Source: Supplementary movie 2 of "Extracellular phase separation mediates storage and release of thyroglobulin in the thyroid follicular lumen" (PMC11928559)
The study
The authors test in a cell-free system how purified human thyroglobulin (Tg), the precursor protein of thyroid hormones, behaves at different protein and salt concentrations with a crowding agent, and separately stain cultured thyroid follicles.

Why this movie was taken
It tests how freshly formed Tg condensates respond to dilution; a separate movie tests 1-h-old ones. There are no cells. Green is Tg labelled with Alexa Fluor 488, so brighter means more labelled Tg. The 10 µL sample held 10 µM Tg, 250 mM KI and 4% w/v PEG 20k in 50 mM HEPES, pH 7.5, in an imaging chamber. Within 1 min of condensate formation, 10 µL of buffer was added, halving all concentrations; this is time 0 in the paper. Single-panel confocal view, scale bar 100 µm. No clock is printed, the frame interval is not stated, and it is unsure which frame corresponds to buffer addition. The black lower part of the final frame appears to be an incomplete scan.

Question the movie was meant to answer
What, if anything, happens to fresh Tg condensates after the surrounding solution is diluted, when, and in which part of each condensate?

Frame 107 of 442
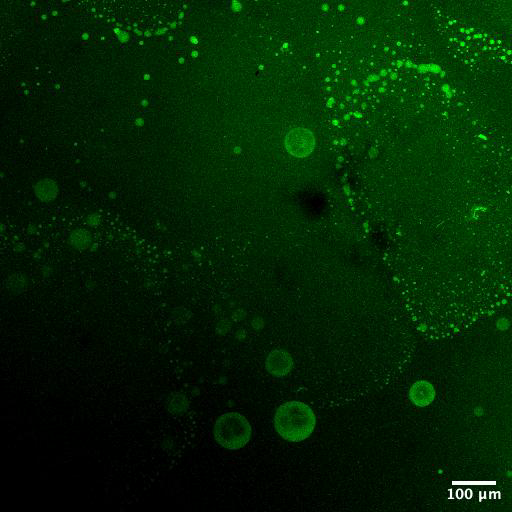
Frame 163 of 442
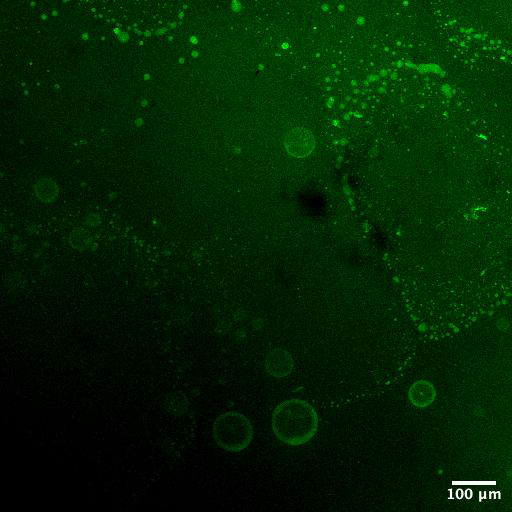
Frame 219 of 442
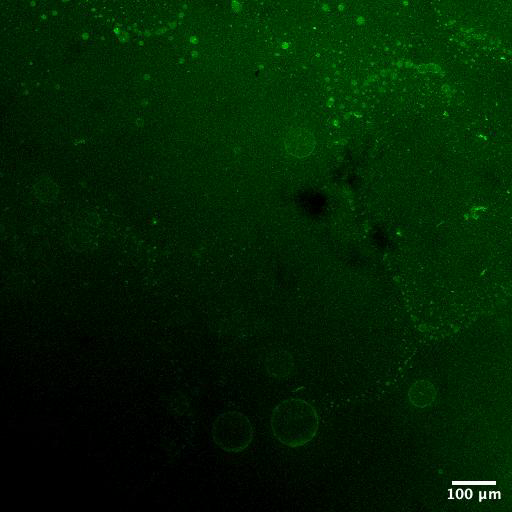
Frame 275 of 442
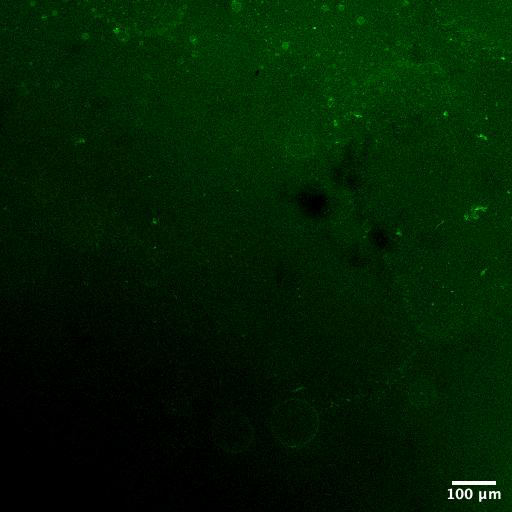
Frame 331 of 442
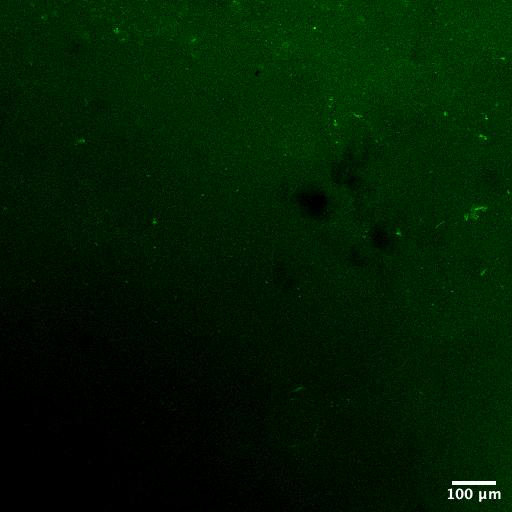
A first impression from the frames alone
Shells fade at nearly constant diameter instead of shrinking or bursting. Frames: after inflation nearly stops, the rims keep their diameter and circular outline while losing almost all their signal, and shells of different sizes lose similar fractions. Inference: Tg is being lost throughout a network held in place, such as a gel-like skin or a film stuck to the glass, rather than receding from a liquid surface. The similar pace suggests the shared solution sets the rate. A permeable, elastic shell in a sample this fresh would be unexpected for a simple liquid.

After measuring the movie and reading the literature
Dissolving thyroglobulin shells fade with little shrinkage
After dilution, droplets of the thyroid protein thyroglobulin hollow out, keep widening for a while, and then their outlines fade almost in place, as either a swollen gel skin or a film stuck to the glass would do.

What cannot be settled comes first: one optical plane, one movie, untreated glass and no mechanical test. Whether these are gel shells or films pinned to the glass was not tested and cannot be from these files.

A free liquid droplet diluted into a one-phase mixture would be expected to shrink from its surface. These thyroglobulin condensates instead hollow out, widen and fade. In 5 of 5 measured condensates the rim moved outward between frames 165 and 265 while dimming. The first reader's statement that inflation had nearly stopped by 163 is therefore wrong: the largest shell widened about another 10%. From 265 its diameter was constant within about 1% while its rim lost a further two thirds of its height. Later inward movement was absent in 2 of 5 and slight in 3 of 5, at most about 4%, on very faint rims. A synthetic ring shrinking by 1.5 pixels was detected. Among 45 small dissolving droplets, 3 had narrowed by more than 10% when median height had fallen to 35%.

The three named shells lost 91-95% of rim height between 163 and 331. A fourth condensate lost only 82%, so the pace is similar but not uniform. Bleaching is not the main cause: 40 persistent clumps kept a median 76%, though individual clumps varied widely.

Shape gives mixed evidence. One elongated body emptied while keeping its length, unlike a relaxing liquid; a second irregular body became somewhat rounder. The largest rim lost height far more than width.

My leading reading is a cohesive, swollen outer layer attached to glass and losing protein in place, about 50%. A pinned film thinning in height is close behind, about 38%: the layout survives buffer addition by eye and dotted outlines persist, but the edge first moved outward by about a third in radius. Elasticity and permeability are inferences.

The source paper reports centre-first dissolution, attributes it to ageing at the interface, and shows slower interface recovery after about 20 minutes. Fig. 3A shows the rings without measuring size. Thus the gel-skin idea is close to the authors' own; the measured swell-then-fade geometry is what is added. The nearest precedent is degrading microgels, which swell, plateau and lose fluorescence; polymer condensates also swell before dissolving. The finding did not repeat in either other movie. It is a modest new case of a known kind, worth a z-stack and non-stick glass.

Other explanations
1. Liquid film or contact line pinned to glass, thinning in height at a fixed footprint: about 38%. FOR: condensate layout relative to a fixed dark blob survives buffer addition (Fig. 3A, by eye); specks are in focus with the rims; faint dotted outlines remain at frames 400-440; aged condensates are said to wet the glass; adhesion is also offered for the microgel plateau. AGAINST: the edge first travels outward (L outer radius 19.2 to 25.5 px), so it was not pinned then.
2. Free liquid shell thinning radially: about 8%. FOR: partial rounding of one irregular body and slight late inward drift. AGAINST: width above the speck floor, long body keeps its length, no bursting seen.
3. Photobleaching or display scaling as the main cause: about 2%; clumps keep 76% on average.
4. Focus drift: about 2%; specks stay sharp, ridges narrow rather than blur.
Not a rival for fading: the hollowing itself may come from dilute phase forming inside a slowly equilibrating condensate or from an aged rim (source paper).

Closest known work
NEAREST: PMC10606370 (opened): fluorescent cross-linked microgels under confocal swell, plateau in diameter and lose fluorescence; adhesion to the well is suggested. Differs: covalent gel, chemical cleavage, solid not hollow. LEFT AS NEW: the swell-then-fade geometry measured in hollow thyroglobulin condensates after dilution.
PMC11733949 (opened): long-polymer condensates swell before dissolving; bulk volumes, and volume falls at the end.
PMC9908939 (opened): dilute pockets from slow equilibration in polyrA/PEG; hollowing, not rim fading, in the passages read.
PMC10275875 (opened): DNA droplets swell with vacuoles, then pop.
PMC9306657 (opened): reversible inflation of silk coacervates to semipermeable vesicles; passages read show no in-place fading.
PMC9400878 (opened): decay rate constant independent of volume, but droplets shrink.
PMC11468722 (opened): gel rods keep shape, round up when liquid. PMC12462236 (opened): review of coacervate vesicles. PMC11288893: FUS surface ageing, abstract only. A thyroglobulin search found only the source paper on this protein.

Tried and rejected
Bleaching as main cause: rejected by clumps on average. Drift: rejected. Insensitive radius fit: rejected by still and shrinking synthetic rings. My first wording, that no rim moves inward: withdrawn after per-object fits of T and M. That irregular bodies simply refuse to round up: narrowed to 1 of 2 (the long body's automatic outline fails from frame 265). Sphere versus glass ring from radial profiles: dome-like at first, later a rim over a flat dim centre, which suits a projected shell or pinned dome; left open. Frame interval: about 1.2 s if movie frames are matched to Fig. 3A by eye, so constants are kept in frames.

